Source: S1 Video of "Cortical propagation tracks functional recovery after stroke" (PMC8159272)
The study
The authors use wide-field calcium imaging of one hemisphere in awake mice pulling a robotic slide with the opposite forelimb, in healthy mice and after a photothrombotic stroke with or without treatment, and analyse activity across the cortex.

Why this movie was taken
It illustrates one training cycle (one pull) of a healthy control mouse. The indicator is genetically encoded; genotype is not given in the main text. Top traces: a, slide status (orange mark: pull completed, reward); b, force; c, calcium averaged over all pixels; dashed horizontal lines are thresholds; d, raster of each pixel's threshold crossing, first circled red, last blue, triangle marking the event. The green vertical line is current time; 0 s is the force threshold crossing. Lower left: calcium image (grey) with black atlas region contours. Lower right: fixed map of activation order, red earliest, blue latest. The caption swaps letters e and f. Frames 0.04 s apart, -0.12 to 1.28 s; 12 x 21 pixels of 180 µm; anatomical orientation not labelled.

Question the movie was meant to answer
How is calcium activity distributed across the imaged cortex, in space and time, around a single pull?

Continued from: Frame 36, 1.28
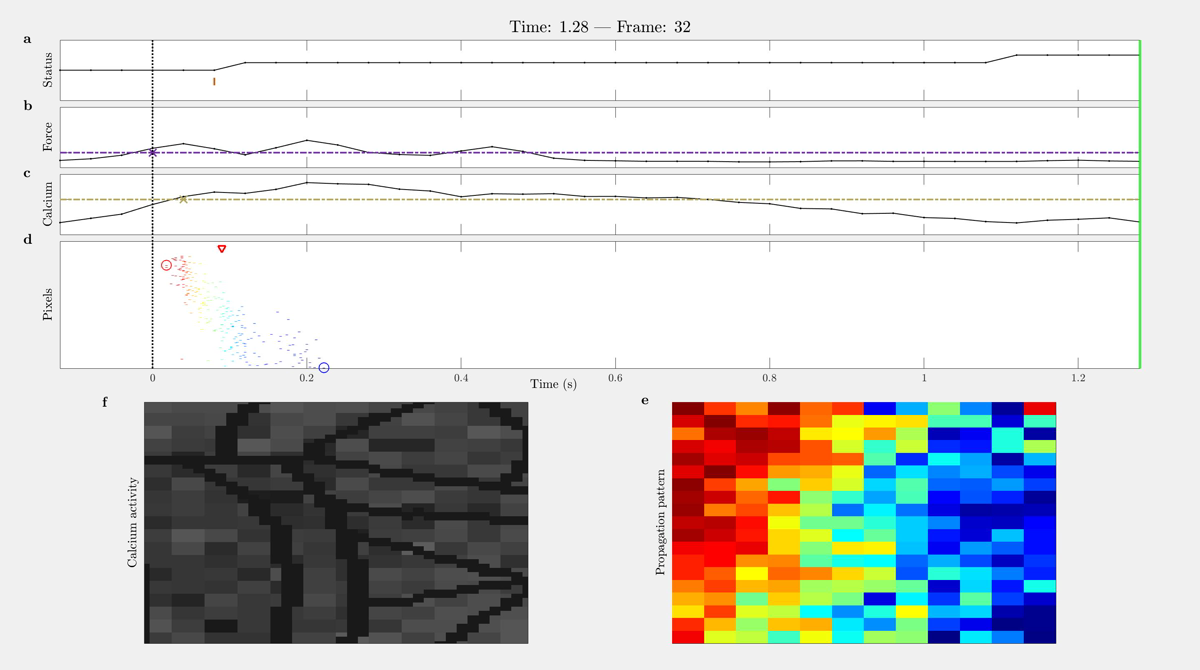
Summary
During a pull, motor cortex drives the limb while somatosensory cortex receives touch and limb-position signals; thalamic and intracortical connections link them with retrosplenial cortex near the midline. Firing admits calcium, which brightens the indicator with a lag and a slower decay. Calcium is low and patchy at -0.12 s and begins rising with force before the 0 s force threshold. Pixels then cross threshold between about 0.02 and 0.22 s, starting in the presumed retrosplenial territory and the motor area in front of it and ending laterally. About half have crossed by pull completion at 0.08 s, so reward did not start the response. After a slight dip, a second rise shared by all areas peaks at 0.20 s, alongside the largest force peak. The medial territory then fades first, while presumed trunk and parietal areas stay active after force subsides at about 0.5 s. Mean calcium stays near its threshold until about 0.7 s, then falls to its pre-pull level by about 1.12 s. Deactivation thus runs from the midline outward over about half a second.

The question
Partly answered. For this pull, calcium activity is cortex-wide but ordered: it starts medially around force threshold, reaches the last lateral pixels within about 0.2 s, and fades medially first. The 0.08 and 0.12 s frames show the medial excess most clearly; the raster and activation map show the full order, graded across area contours. Frames at 0.44 and 0.64 s show the sustained lateral focus, and 1.28 s the return to rest. Two limits matter. Areas reach half of their own peak within about 0.03 s of each other, so unequal response size probably explains much of the crossing order. The image and raster run about 0.04 s behind the mean trace, so timing against force is uncertain by one sample. One healthy pull cannot show reproducibility or the effect of stroke, and area names rest on how the unlabelled contours fit the atlas.

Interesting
1. The presumed retrosplenial territory leads and responds most, yet keeps only half of its peak by 0.44 s while trunk and parietal areas keep over four-fifths. Afterwards it stays darker than the parietal-visual areas until at least 1.28 s, a difference absent before the pull. Confidence is high in the change and low in the cause, since briefer firing, suppression and blood absorption would look alike. Average many pulls with haemodynamic correction and record spikes in both territories.

2. Calcium stays near threshold for about 0.2 s after force subsides, then falls faster without a force or slide event. Continued firing from limb feedback, posture or licking is plausible: the indicator's half-decay was only 0.14 s in one Thy1-GCaMP6f line (PMC4177405), and the published task gives milk about 0.5 s after the pull (PMC9114305). Confidence is moderate because the reward and licking are not shown. Film the mouse, omit rewards on some trials, and deconvolve against electrophysiology.

3. The limb produces three force peaks, and calcium shows a medially weighted first rise, a second rise shared by all areas, and a small general upturn. The cortex may show its sequence once per pull bout and respond to later force pulses as a whole. Confidence is low because one pull was sampled at 0.04 s. Compare single- and multi-peak pulls with a faster indicator or voltage imaging.

